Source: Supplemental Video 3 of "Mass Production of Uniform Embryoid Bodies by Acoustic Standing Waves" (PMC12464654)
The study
The authors use ultrasound standing waves from piezoelectric ceramics to gather human induced pluripotent stem cells (line NP0040-8) into embryoid bodies without a scaffold. They then culture these on a shaker and put them through a cardiomyocyte differentiation protocol (CHIR99021, then the Wnt inhibitors IWP2 and XAV939).

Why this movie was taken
It most likely belongs to the live observation of the aggregates during cardiac differentiation, which the paper followed for about 20 days. The caption gives only the video number, so the day of differentiation, the ultrasound frequency and the seeding density are not known. It is a single greyscale transmitted-light view of several aggregates, with no fluorescent marker. Grey levels show only how light passes through the sample and do not report cell type. Scale bar 100 µm. The frame interval and total duration are not stated, and no clock is printed.

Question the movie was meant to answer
Do the aggregates show any movement of their own during the recording, and if so, which ones, in which parts, and with what timing?

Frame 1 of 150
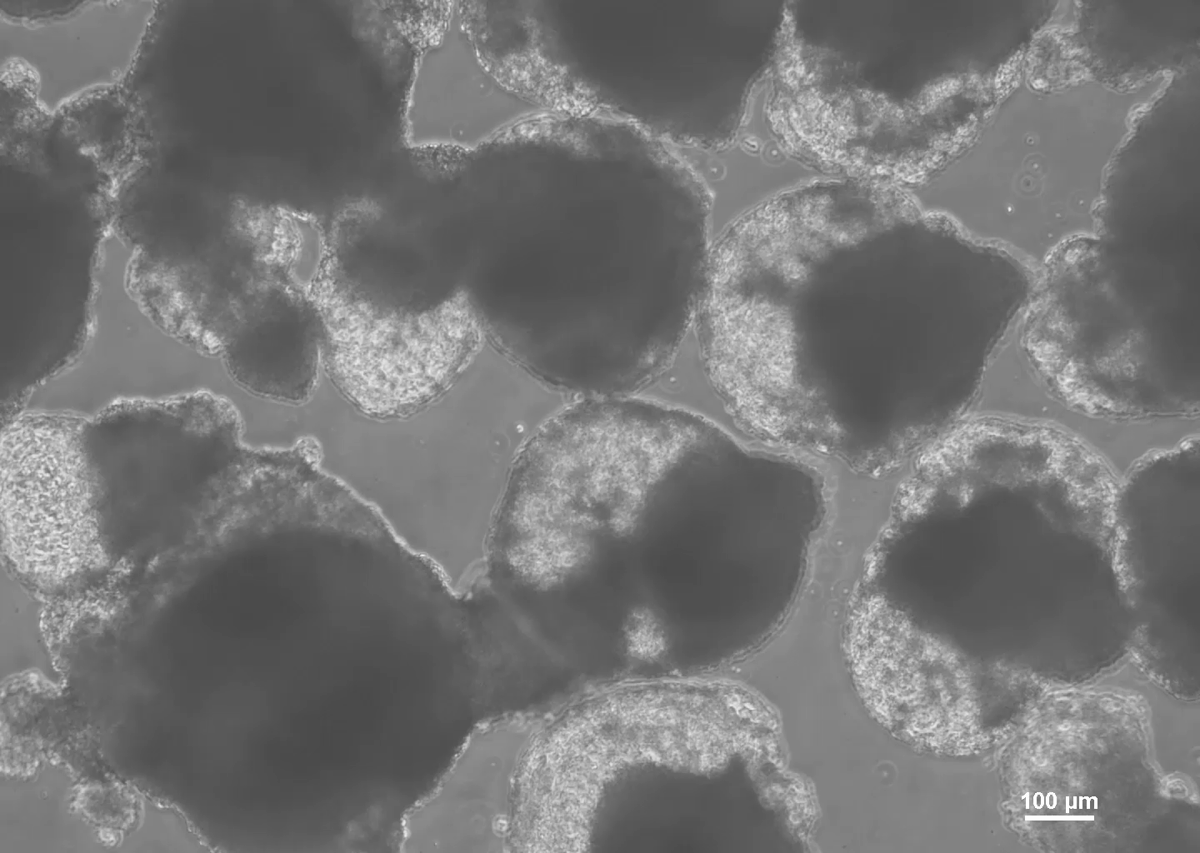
These human iPSC aggregates are multicellular tissues from a cardiac differentiation protocol, and the question is whether any part of them now moves by itself. In this protocol, CHIR99021 activates Wnt signalling to push pluripotent cells toward mesoderm, and IWP2 and XAV939 then suppress it to favour cardiac fate. In other iPSC cultures, the resulting immature cardiomyocytes depolarise spontaneously, calcium enters and triggers further release from internal stores, and sarcomeres shorten. Gap junctions spread the excitation, so a coupled patch twitches as a unit and pulls passively on its neighbours.

Here the aggregates are no longer simple spheres. Most are several hundred micrometres across and combine a compact mass, too thick for much light to pass, with thinner granular tissue, often as a crescent or lobe. A smooth, thin border surrounds many of them, probably an epithelium-like surface layer. The thinner lobes could be sheets or fluid-filled cysts; opacity reports thickness and density, so neither region can be called cardiac. Several aggregates touch, and the central one joins its large neighbour through a broad tissue bridge, suggesting fusion. Such a bridge could carry force and perhaps excitation. A single frame cannot show beating; repeated, local deformation that returns to rest would be the evidence for it.

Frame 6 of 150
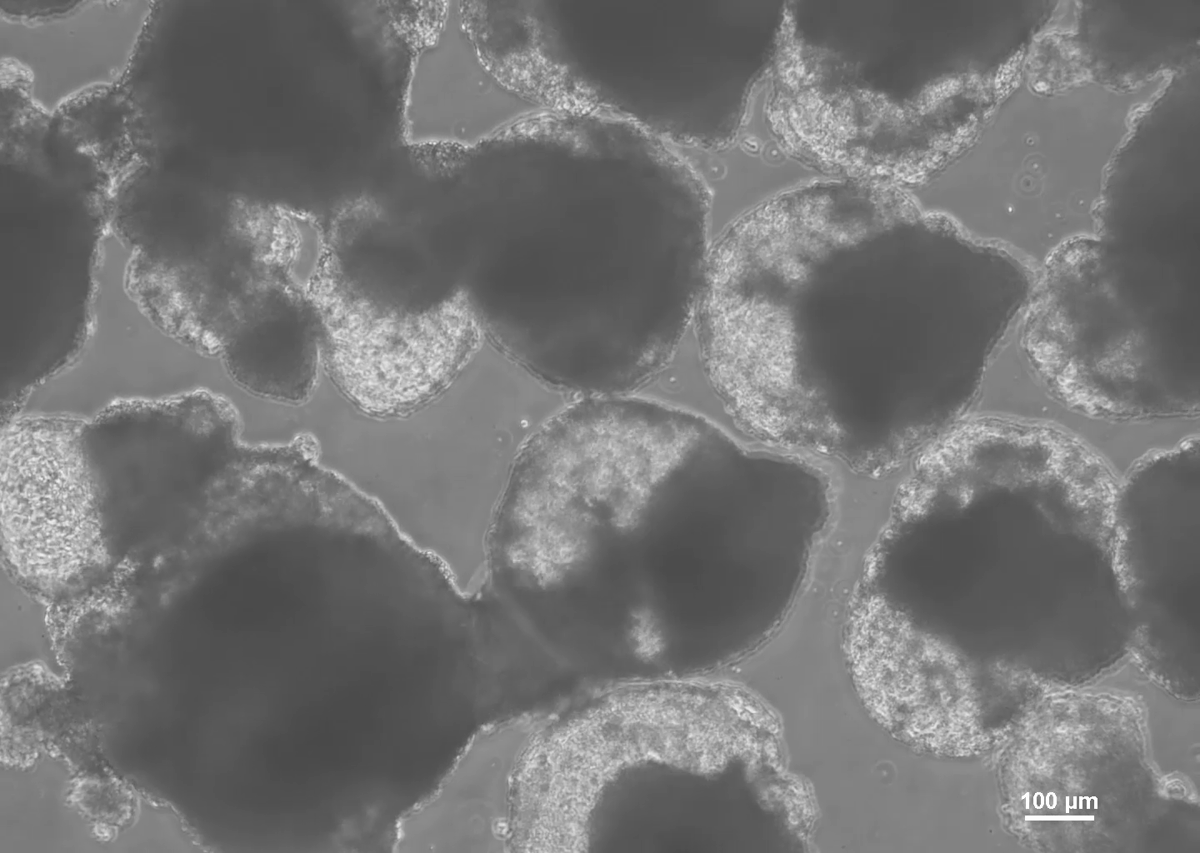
The large fused mass is probably relaxing, so the recording seems to open late in a contraction and not at rest. Its outlined area grows by about 1%, its span from upper flank to lower edge lengthens by nearly 10 µm, and the notch where it joins the central aggregate advances about 13 µm toward that partner. Expansion is what cardiomyocytes would allow as calcium falls and cross-bridges let go, although outside tissue pulling the mass open could look similar. A small free particle beside the pair also shifts, probably carried by displaced fluid.

The central aggregate re-extends too: its far border moves outward about 5 µm, mainly after frame 3, which suggests release there as well. The aggregate beneath it shifts about 4 µm from frame 3, and a lobe at the far upper corner starts to move near frame 6. The crescent-bearing aggregate above the central one stays within about 1 µm, which argues against stage drift. One expansion is not yet a demonstrated beat.

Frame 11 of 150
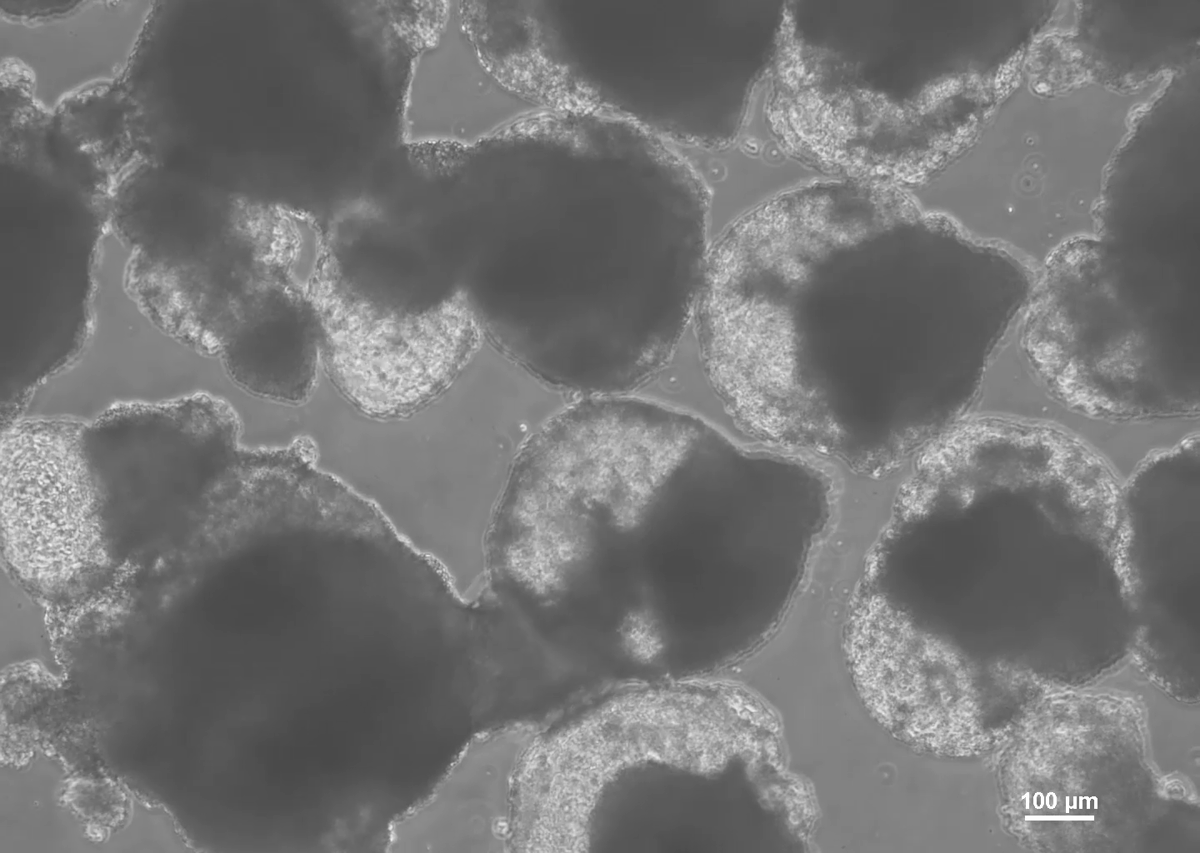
The large fused mass is finishing its relaxation and comes to rest: in cardiac muscle, calcium is pumped back into stores and out of the cell, cross-bridges detach, and the stretched tissue settles. The notch continues about 8 µm in the same interval, mostly by frame 8, while the lower bridge edge moves outward by about 14 µm and the lower ragged flank by about 8 µm. From frame 8 the mass slows, and its outlined area stays within about half a percent. That slowing approach fits viscoelastic recoil. The bright patch inside the central aggregate slides about 6 µm toward the bridge and then stops as well, so both partners settle together here.

Movement is not confined to the pair. The aggregate at the near edge shifts about 7 µm around frames 7–9, the far lower aggregate and its neighbour jerk about 3 µm at frames 9–10, and the aggregate beneath the central one starts to return. Different moments in separate places suggest local activity and not a shared flow. Rhythm still needs a repeat.

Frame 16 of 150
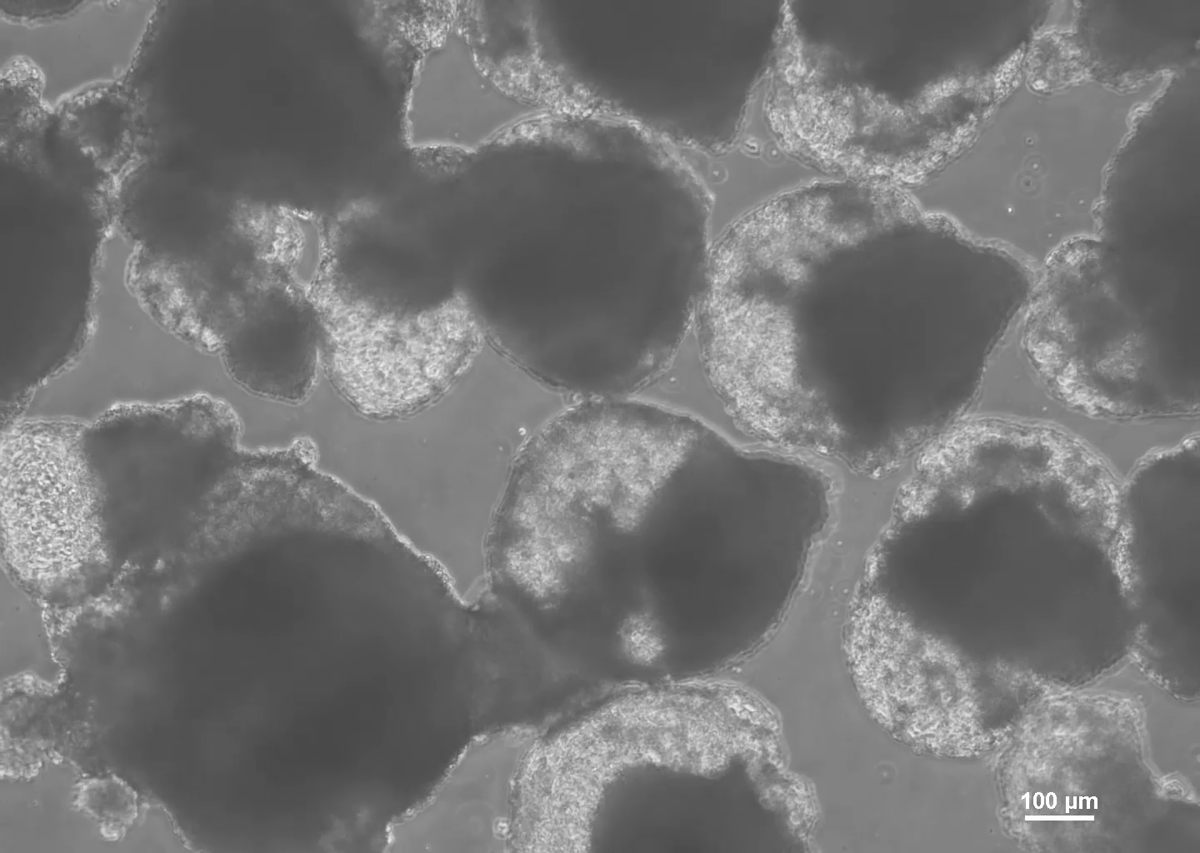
The large fused mass has begun a contraction, the first onset seen in this recording, and it starts at one place. After resting to frame 14, its lower ragged flank jumps inward in frame 15 at almost 9 µm per frame and is about 14 µm in by frame 16, while the upper flank and the notch have moved by only about 1 µm. The tissue at that flank is therefore the likeliest first force generator; excitation may arise near it, or it may simply be the fastest part to shorten. The central aggregate's thin patch barely shifts, consistent with a partner that has not yet been loaded.

The upper fused aggregate moves as well, first at its neck near frame 11 and then at its inner corner, which is about 7 µm displaced by frame 16. Its first shift precedes the flank by about four frames, so the large mass cannot have dragged it. At the far upper side one aggregate shifts about 2 µm from frame 15. The crescent-bearing aggregate above the central one stays still, so stage motion remains unlikely.

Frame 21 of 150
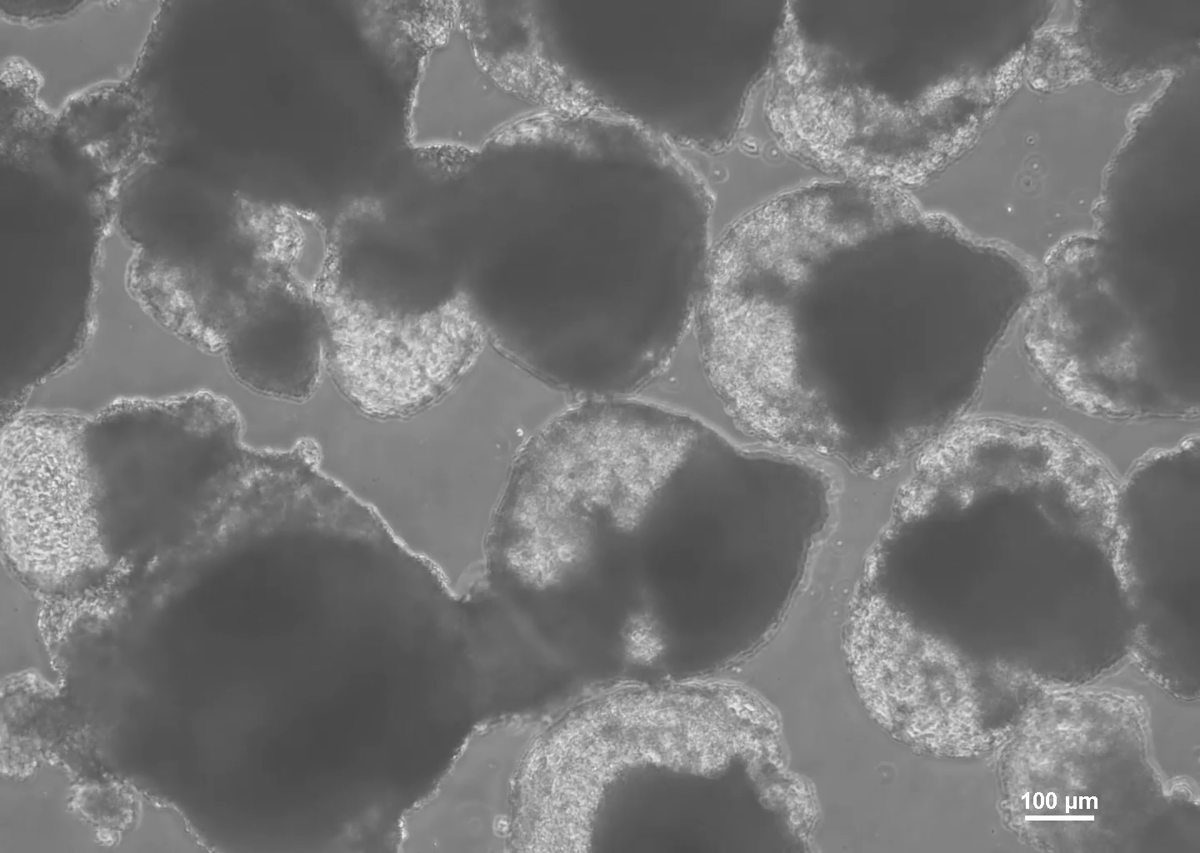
The contraction that began at the ragged flank now crosses the large mass. The upper flank snaps in at frame 17 and the notch at frame 18, three frames after the first movement, as expected if excitation travels through coupled cardiomyocytes, though a purely mechanical delay could contribute. Between frames 17 and 20 the notch retreats about 20 µm, the span from upper flank to lower edge shortens by roughly 16 µm, and the outlined area falls by about 1%. The retreat is therefore shortening, and the advanced position is rest. The ragged flank lengthens again while the rest shortens, perhaps because it relaxes first or is stretched by its neighbours.

The bridge stretches by about 16 µm while the central aggregate's thin patch moves 1 µm or less, so the large mass drives and the bridge yields.

The upper fused aggregate is displaced a second time, about 10 µm at its inner corner from frame 17. The lobe at the far lower corner jumps at frames 16–19 by 10–15 µm, and an aggregate at the far edge starts at frame 17, so activity is not confined to this mass.

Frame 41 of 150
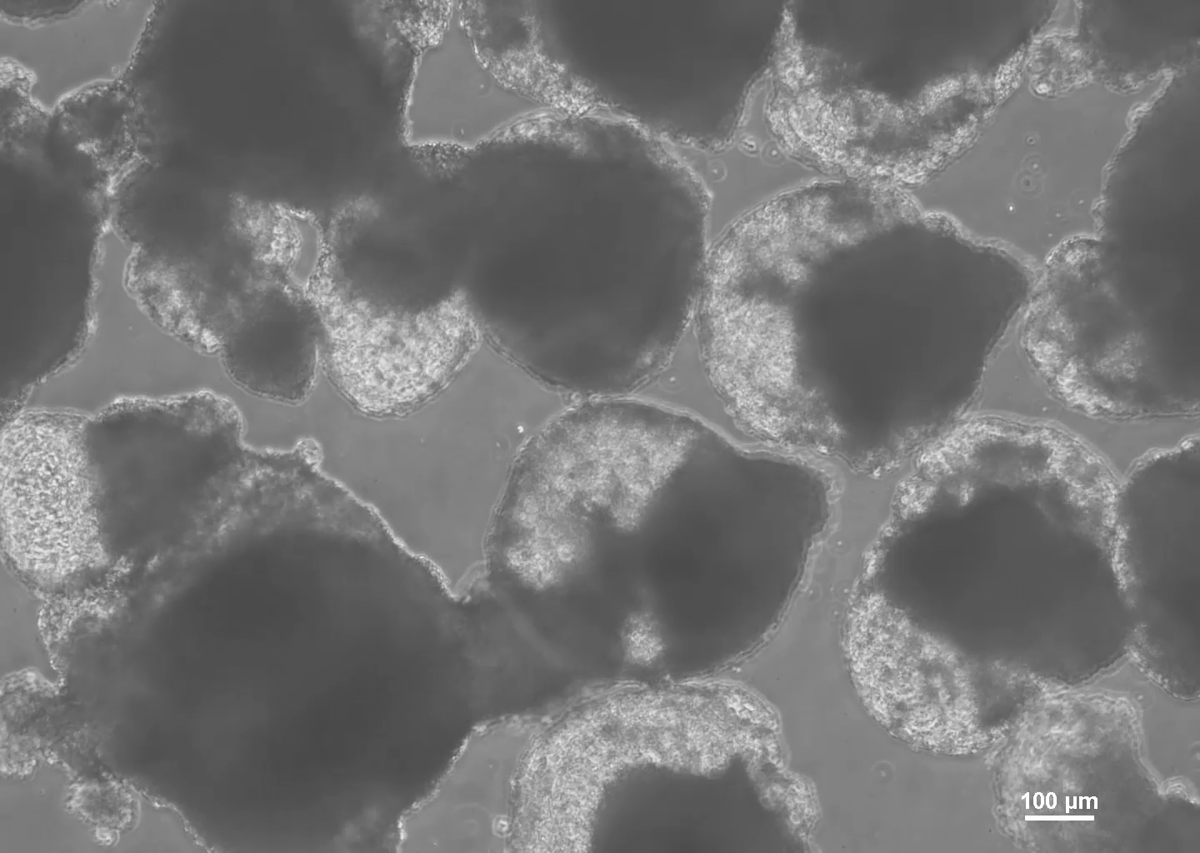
The large fused mass completes one full cycle and is contracted again, the repeat that rhythmic cardiomyocyte activity requires. It relaxes over frames 22–27, rests with its notch advanced until the mid-thirties, then shortens in the same order as before: ragged flank at 35, upper flank at 37, notch at 38. Flank and notch each follow their last onset by 20 frames. At frame 41 the notch is held in its retracted, shortened position, almost where it stood at frame 21, and the bridge has nearly the same stretched length, so fusion or migration adds little over this interval.

Other aggregates keep different times. The upper fused aggregate's neck jerks near frame 30, about 19 frames after frame 11 and while the large mass is resting, so it is not merely dragged. The far lower aggregate contracts at frame 28, its borders drawn by roughly 6–9 µm, and has largely recovered by 41. A far upper lobe moves about 8 µm from frame 37, and the far lower corner lobe fires again near 39 with its border about 10 µm from its frame 21 position.

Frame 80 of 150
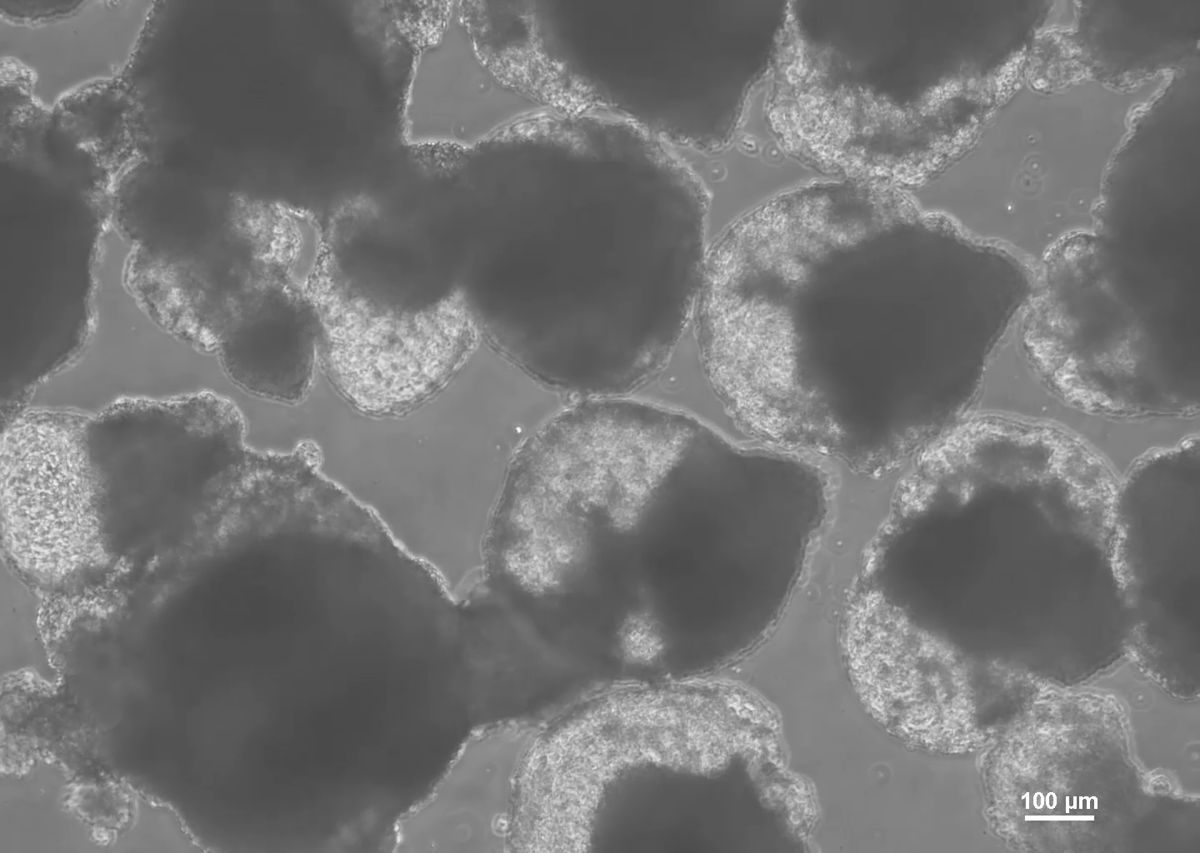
The central aggregate shows that it contracts for itself, while the large mass beats twice more. From about frame 46 to 57 the central dense tissue shortens: its inlet withdraws, its thin patch shifts about 10 µm, and the far border is drawn in by roughly the same amount. This begins about 8 frames after the large mass's notch pulled back at 38, when that mass is already relaxing, so passive pulling through the bridge does not explain it. The movement is also held much longer than one beat of the large mass.

The large mass shortens with its notch at 58 and 78, each time with the ragged flank three frames ahead (55 and 75), so a fixed starting site and a 20-frame rhythm now have four examples. Frame 80 is again the shortened state.

Neighbours follow their own times. The aggregate beneath the central one shifts about 3 µm from 47, the far lower aggregate contracts again near 66, the far upper lobe near 71, and the corner lobe near 61. Near-simultaneous onset beneath the central aggregate could still mean shared loading.

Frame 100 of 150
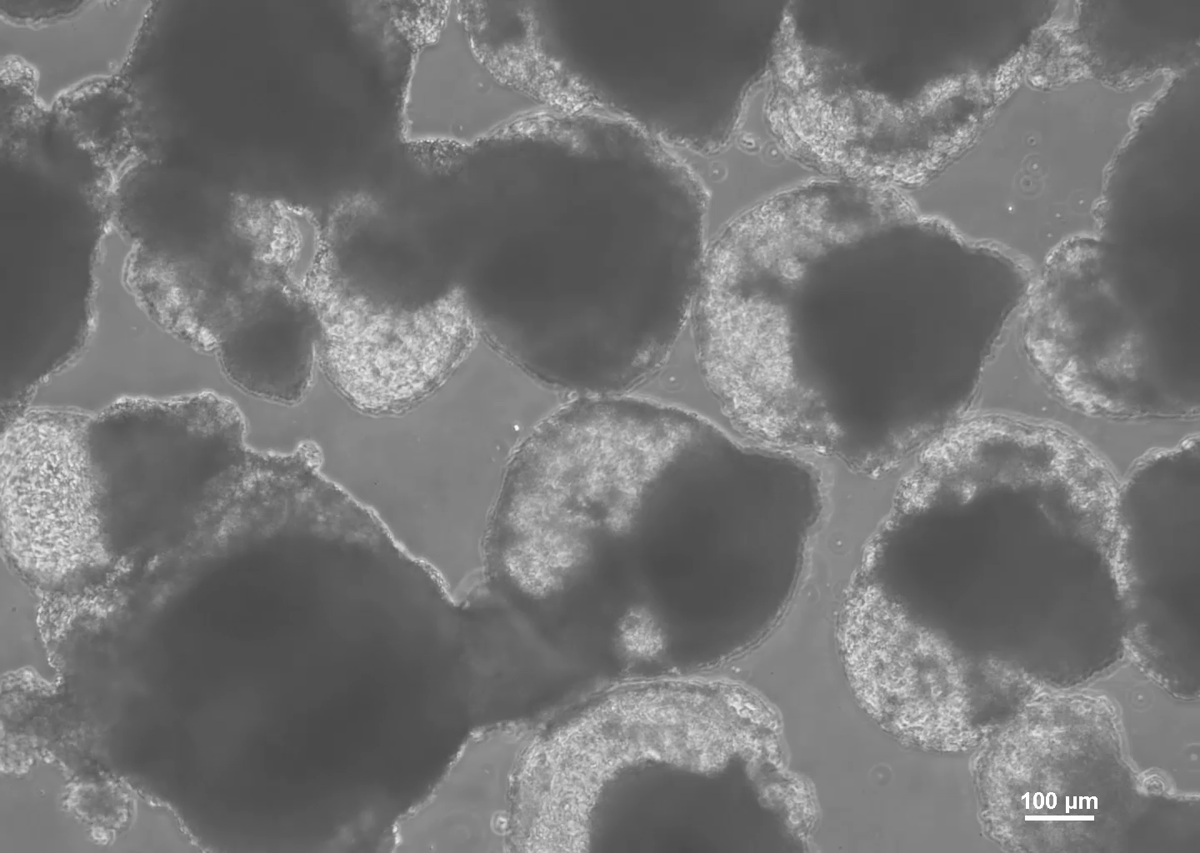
A previously silent aggregate contracts for the first time in this recording, while the large and central ones repeat. The crescent-bearing aggregate above the central one had held still within a few micrometres; at frames 98–99 its dense core and far tip jump, and its border is displaced about 9 µm by frame 100. Such tissue may have a very slow pacemaker, or it may fire only when stretched or triggered.

The central aggregate contracts from about frame 94, 48 frames after its last onset: its inlet withdraws and its far border draws in about 7 µm. It starts just before the large mass's ragged flank moves at 95, and 16 frames after that mass's last notch retreat, compared with 8 the time before. This shifting phase argues for a separate pacemaker.

The large mass relaxes by about 87, rests, then shortens in its usual order (flank 95, upper flank 97, notch 98), still 20 frames apart. The aggregate beneath the central one moves at 90, ahead of it this time, so those two are not locked either. The far lower corner lobe fires near 84 and ends farther from its start.

